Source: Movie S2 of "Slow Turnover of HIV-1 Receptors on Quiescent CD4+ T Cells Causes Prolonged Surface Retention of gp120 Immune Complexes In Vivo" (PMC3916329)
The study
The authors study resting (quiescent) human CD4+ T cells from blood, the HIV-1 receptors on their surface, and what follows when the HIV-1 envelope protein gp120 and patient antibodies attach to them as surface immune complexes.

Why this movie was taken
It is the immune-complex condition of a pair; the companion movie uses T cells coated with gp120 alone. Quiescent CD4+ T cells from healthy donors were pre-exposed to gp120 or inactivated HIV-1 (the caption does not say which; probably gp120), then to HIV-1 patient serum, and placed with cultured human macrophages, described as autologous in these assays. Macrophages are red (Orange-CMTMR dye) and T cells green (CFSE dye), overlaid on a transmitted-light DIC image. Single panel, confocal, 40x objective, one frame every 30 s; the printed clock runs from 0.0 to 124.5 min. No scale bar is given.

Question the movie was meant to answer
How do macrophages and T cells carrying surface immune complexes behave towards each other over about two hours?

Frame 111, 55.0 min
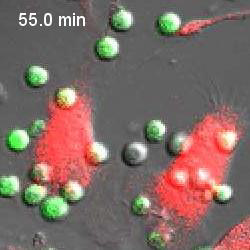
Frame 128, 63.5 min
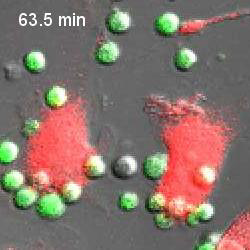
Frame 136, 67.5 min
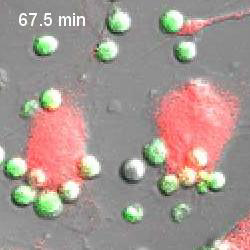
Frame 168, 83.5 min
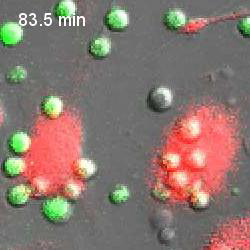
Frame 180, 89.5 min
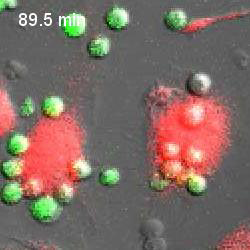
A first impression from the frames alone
T cells pass through cycles of coverage and re-exposure and come out round and CFSE-positive. Seen: T cells within the outline at 55-60 min emerge at the tail by 63.5-67.5 min, are covered again by 74.5-83.5 min, and the paler T cell comes out at 108.5-111 min after about half an hour. They stay round and keep dye. Known: a sealed phagosome does not normally give back its target intact within minutes. Inference: cups stay open or the T cell rides on the surface. Repeated close contact without killing is a geometry in which the macrophage could strip gp120-IgG-CD4 complexes from a living T cell, but receptors are not labelled here.

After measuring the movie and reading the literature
Macrophage covers T cells, then uncovers two intact
In one film, a macrophage that seems to have swallowed antibody-coated T cells later uncovers two of them, still round and green, so overlap in a flat image does not by itself prove that a cell has been eaten.

Whether these T cells were ever enclosed cannot be settled from this movie: it has one focal plane and no membrane or receptor label. What can be settled is that some covered cells come back.

I followed five T cells that became ringed by macrophage red. Two of five are clearly uncovered again, and one of five, the lower left cell, does a full cycle: ringed at 51.5-59.5 min, more than half exposed at 63.5-69.5 min, ringed from 77.5 min. The paler cell is covered for about 28 min and shows at the edge from 106 min. Two others are only partly uncovered for a few minutes. The fifth, on another macrophage, is never released, and one of the partial cases then stays covered for at least 46 min. None leaves its macrophage; the paler cell is still attached and green at the end.

Their green is not kept throughout. In the lower left cell it drops about five-fold under cover and returns on exposure, while two free T cells do not follow that pattern. Under cover, the T-cell area is as red as the macrophage around it; when exposed it is not. So the T cell then lies outside the focal plane. That fits a cell lifted on the macrophage or in an open cup, but also a sealed vacuole above the plane, so it does not decide between them. What favours surface or open cup is the motion: on release the macrophage centre moves 46 px and the T cell 7 px. On re-covering the T cell also moves, so the macrophage is not the only mover.

In the control movie with gp120 alone I found no long cover-and-release, but one T cell is partly overlapped, loses its green and regains it. Dye loss beside a macrophage therefore does not need antibody. Lasting overlap seems to, from one movie each, in line with the paper's fixed counts.

The paper calls this phagocytosis finished within 1.5 to 3 h. Only 8% of ingested cells are dying at 1.5 h, so round cells within two hours could also be internal. Figs 4 and 5 show fixed cells; S5 and S6, which could matter, were not available.

The nearest known result is failed Fc uptake of soft antibody-coated beads, with popping or partial eating in nearly 40% of events. What is left as new is one cycle, in one T cell, on one macrophage. It is mainly a warning that single-plane overlap may overcount swallowed cells. Stripping of immune complexes is untested.

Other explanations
1. Sealed engulfment, then expulsion of an intact T cell: about 12%. For: full red surround for 8-28 min; the out-of-plane test does not exclude it. Against: L's release coincides with retraction of the whole macrophage.
2. Macrophage lamella over T cells held against the glass: about 15%. Also gives overlap and loss of plane. Bright domed DIC suggests height, but is not decisive.
3. Different T cells swap places: under 3% for L and M (at least 18.7 px apart), about 5% for V, which emerges near the image edge but is the only cell there in consecutive frames 207-223.
4. Display or focus artefact: under 5% (free-cell controls; timing before the brightness steps).
Roundness and dye do not argue against being inside: Fig. 4D has only 8% TUNEL-positive at 1.5 h.
Is antibody needed for lasting overlap? Detections with coverage at least 0.9 after frame 145 are 26% in S2 and 3.5% in S1, and the S1 hits are mostly macrophage bodies or the clock. One movie each, detections not independent.

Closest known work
Nearest: PMC8585483 (passages opened). IgG-coated soft particles and macrophages: about 24% 'popping', which can be sudden target release, and about 14% partial-eating attempts. Same: Fc-driven uptake fails and the target comes back. Differs: gel beads, strong squeezing and recoil; here living T cells stay round and are uncovered as the macrophage retracts. Left as new: one full cover-release-cover cycle of an immune-complex-coated primary T cell.
PMC12716991 (passages opened): macrophages nibble antibody-coated cells depending on tension. Differs: membrane bites measured; none seen here.
PMC11031382 (passages opened): macrophage-to-CD4 T cell receptor transfer by CD32, boosted by antibodies in HIV patients. Same cell pair. Differs: transfer goes to the T cell; no cover cycles in passages read.
PMC5760106 (passages opened): HIV-coated, opsonised CD4 cells; the assay cannot separate phagocytosis from trogocytosis. Differs: flow cytometry, cell lines.
PMC3430864 (abstract only): live Candida expelled from macrophages.
PMC13111440 (opened, no match for release terms).

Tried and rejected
Identity swap. Repeated frames and drift. Brightness step as cause of the green recovery. Automatic coverage count in S1 as a clean control: hits were macrophage bodies and the clock. CFSE level as proof of survival: rejected, it depends on focal plane. DIC texture as a height measure: mixed, dropped as main evidence. Loss of plane as proof of an open cup: rejected, a sealed phagosome above the section would look alike. Searches for release of whole opsonised lymphocytes gave no direct match.

